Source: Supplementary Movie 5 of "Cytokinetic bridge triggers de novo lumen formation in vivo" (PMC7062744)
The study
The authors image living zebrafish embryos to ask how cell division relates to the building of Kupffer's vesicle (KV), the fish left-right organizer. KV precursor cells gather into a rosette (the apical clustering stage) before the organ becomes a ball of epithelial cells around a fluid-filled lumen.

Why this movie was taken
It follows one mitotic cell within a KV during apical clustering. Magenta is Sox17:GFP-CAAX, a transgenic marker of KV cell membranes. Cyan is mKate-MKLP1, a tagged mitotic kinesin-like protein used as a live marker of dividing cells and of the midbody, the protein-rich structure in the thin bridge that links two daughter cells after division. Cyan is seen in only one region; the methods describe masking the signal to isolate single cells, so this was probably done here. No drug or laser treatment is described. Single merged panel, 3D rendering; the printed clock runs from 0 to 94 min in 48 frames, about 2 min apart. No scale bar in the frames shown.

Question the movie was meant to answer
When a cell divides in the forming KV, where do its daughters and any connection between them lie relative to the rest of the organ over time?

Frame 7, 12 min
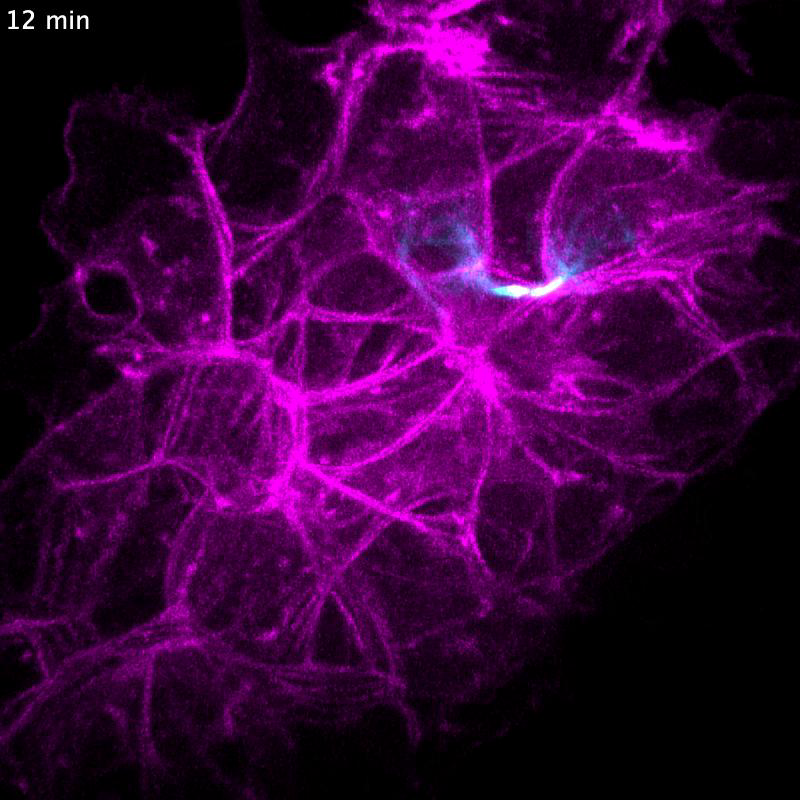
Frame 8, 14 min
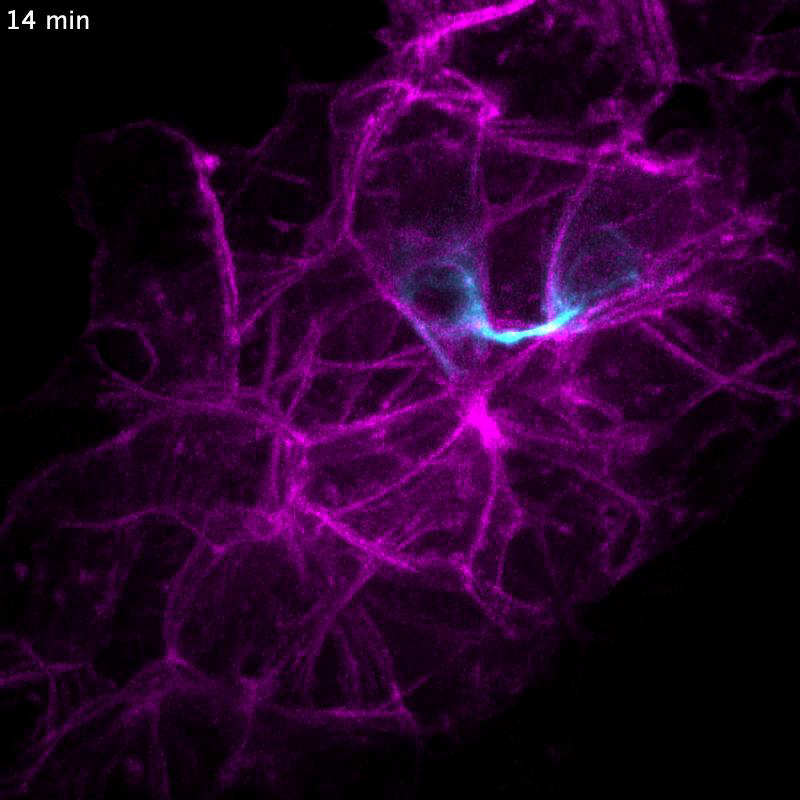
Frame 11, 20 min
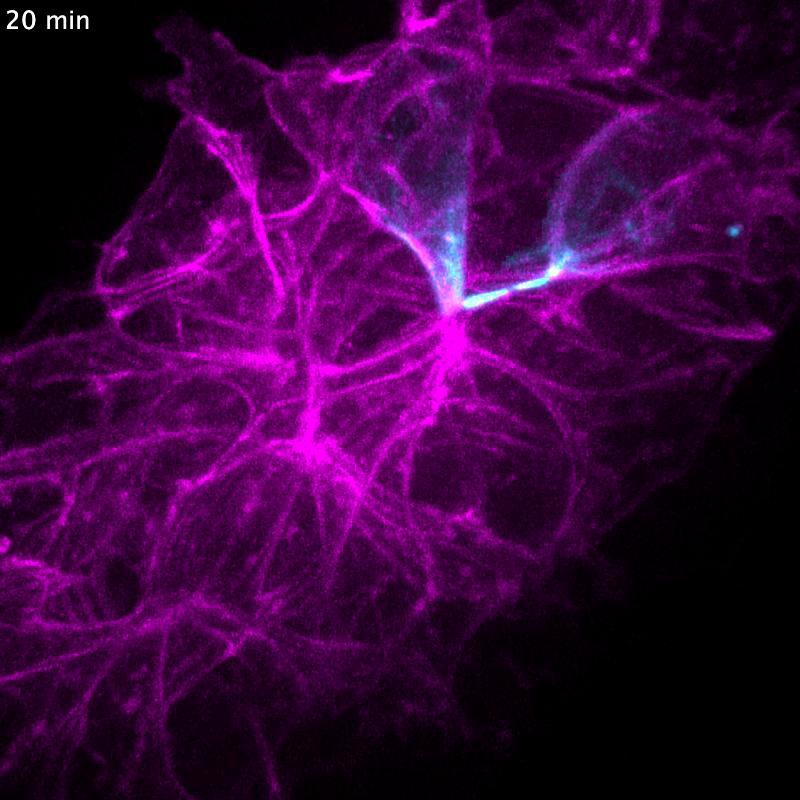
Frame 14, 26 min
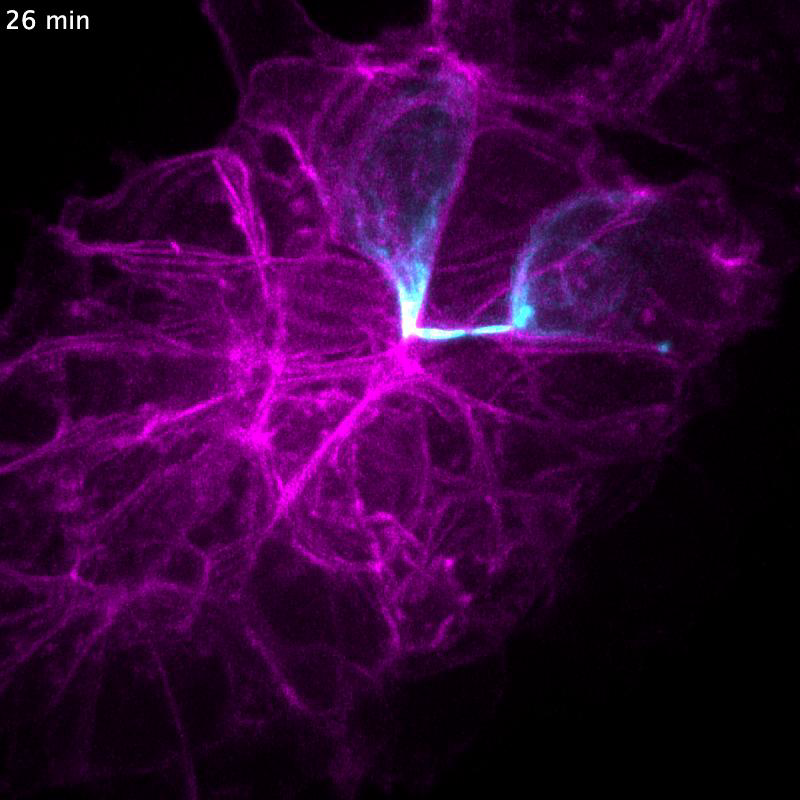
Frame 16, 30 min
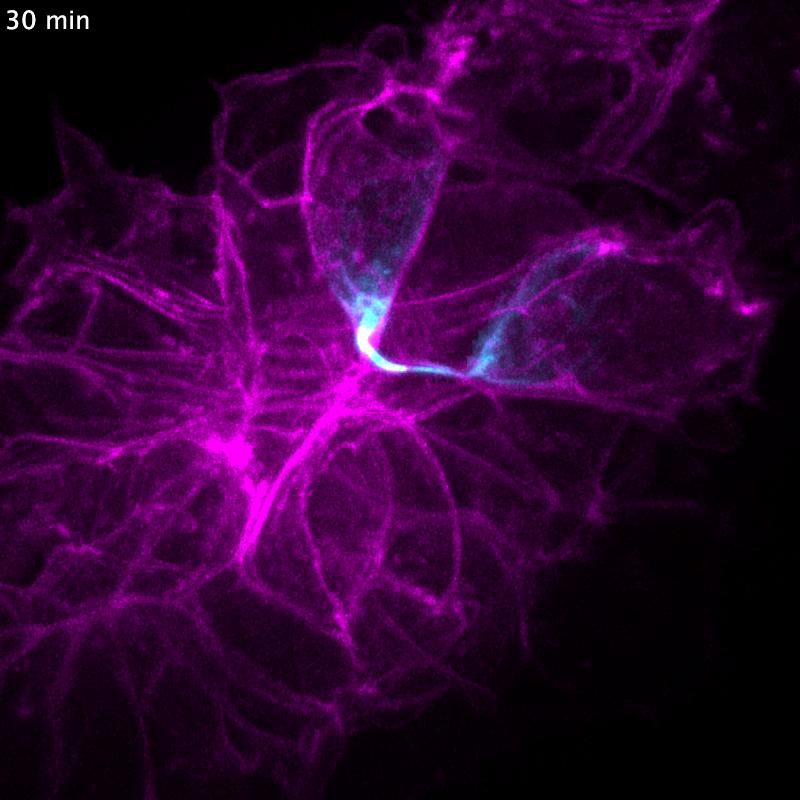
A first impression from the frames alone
Two separate MKLP1-lined prongs, one to the rosette and one to the bridge, merge into one neck. Seen: at 14-18 min the near daughter has a V shape. One MKLP1-lined flank runs to the rosette focus, and a separate MKLP1-rich edge feeds the bridge. By 20-24 min the prongs have merged into one bright neck and the bridge end sits at the focus. Inference: the apical foothold existed apart from the bridge, and the bridge base was brought in by closing the cell surface between them. This is a more specific mechanism than rosette constriction simply towing the bridge, and it could position a bridge at an apical centre.

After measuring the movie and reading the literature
Division bridge root nears its cell's rosette-facing tip
In the one dividing cell filmed in the fish left-right organ, one daughter had a pointed end facing the organ's centre while the link to its sister came out of its side, and over about six minutes the root of that link came close to the point, as seen in a flattened 3D view.

This rests on one division in one movie. Depth, apical identity and force could not be tested, and no independent repeat was available (0 in 5 other movies opened).

When a cell divides in the forming Kupffer's vesicle, the bridge between its daughters ends near the rosette centre. The first reader proposed an intermediate step: one prong of the near daughter holds the rosette, a second feeds the bridge, and the two merge.

The basic geometry is there. At 14-18 min the near daughter tapers to a point facing the rosette focus, and the bridge leaves its side. Tip to bridge-root distance then falls from 69 to 57, 43 and 25 px by 20 min and stays at 26-30 px. Membrane-channel registration predicts 69, 55 and 41 px from tissue motion alone. The root has the largest residual in all three steps, about 15-18 px, and the bridge lengthens from 74 to 103 px.

Several measurements count against a strong reading. Before 14 min the distance is unsteady (77, 58, 69 px). Residuals of 15-24 px also occur at other steps and points, including the far bridge end after 20 min. The tip lies 44-48 px short of the brightest membrane point at 14-16 min, so an existing contact with the focus is not shown; the root finally lies near the tip, not at the focus centre. Two bright ridges remain distinguishable just above the neck at 22-24 min.

The 'two separate prongs' are better described as edges of one tapered cell end: signal between them is above background halfway up, though almost at background near the tip at 14 min. Whether MKLP1 lines the edge is unresolved. It correlates with the membrane channel, but the peaks are often offset and cyan brightens more.

The proposed cause, closure of the surface between foothold and bridge, is untested. Migration of the bridge, narrowing of the cell end and local tilt would look alike here.

Fig. 3 prints this cell at 6 and 22 min and skips the step. The text reports the end position and continued daughter movement. Supplementary figures were read as captions only. The nearest opened work shows midbodies migrating apically after furrowing in C. elegans, including into a rosette; Kupffer's vesicle bridges pointing at the rosette centre are also known. What is left as new is small: in one daughter, the bridge root appears to move from the cell's side to its tip. A second division with its Z stack would decide whether that is real.

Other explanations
1. Projection: tip and base lie at different depths and local tilt brings them together. For: depth is lost; the field jumps at 10->11 (-60,+24 px; correlation 0.69 against 0.81 or more in the other pairs). Against: 26 of the 44 px fall precedes the jump, and the tissue fits show little foreshortening. Tilt of this one cell is not excluded. About 25%.
2. Rosette contraction tows cell and bridge together. For: tip-focus distance also falls (48 to 24 px). Against: tip-base shrinks more than the tissue fit predicts and the bridge lengthens. As the sole cause about 10%; as a contributor, likely.
3. Mechanism rival within the main reading: the bridge or midbody, or its microtubules, migrates along the cell without loss of surface, as midbodies do in C. elegans. For: the neck fills with MKLP1 at frames 11-14. Nothing here separates this from surface closure.
4. Measurement, mask or display artefact. For: masking, saturation at frames 12-14, cyan-membrane correlation, and residuals of 15-24 px in other steps. Against: the edge is visible in the membrane channel, and two thresholds agree. About 15%.

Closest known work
Nearest: PMC6983721 (opened, passages). In C. elegans gut, midbodies form centrally after symmetric furrowing and migrate to the nascent apical midline over about 30 min; in sensilla precursors they cluster at the apical focus of a rosette. Same: bridge or midbody moves apically after furrowing. Differs: worm; no tip-first order in the passages read.
PMC7062744 (source, opened): same cell; reports the end position and continuing daughter movement, not the side-to-tip step.
PMC12148018 (opened, passages): Kupffer's vesicle bridges orient to the rosette centre and small rosettes merge; no side-to-tip step in the passages read.
PMC8460252 (opened, passages): forerunner cells keep focal ZO-1 apical attachments to overlying tissue earlier; division gives detached cells. It neither shows nor excludes a foothold at the later rosette.
PMC4976216 (abstract only): midbody-dependent apical site in cultured cells.
LEFT AS NEW: only the projected side-to-tip step of the bridge root in one Kupffer's vesicle daughter.

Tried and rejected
Phase-correlation registration failed for 10->11 (residuals over 75 px); replaced by an exhaustive shift search plus affine fit.
Automatic focus after frame 12 discarded, because at frame 13 it lands on the cell tip.
Row widths erratic before frame 10; not used.
Movie 6 as an independent repeat rejected.
My first draft called the flank signal bleed-through-like and gave 65% and 25%. Rechecking showed offset peaks and unequal brightening, so lining is now unresolved. Large residuals in other steps lowered the probabilities to 50% and 15%.

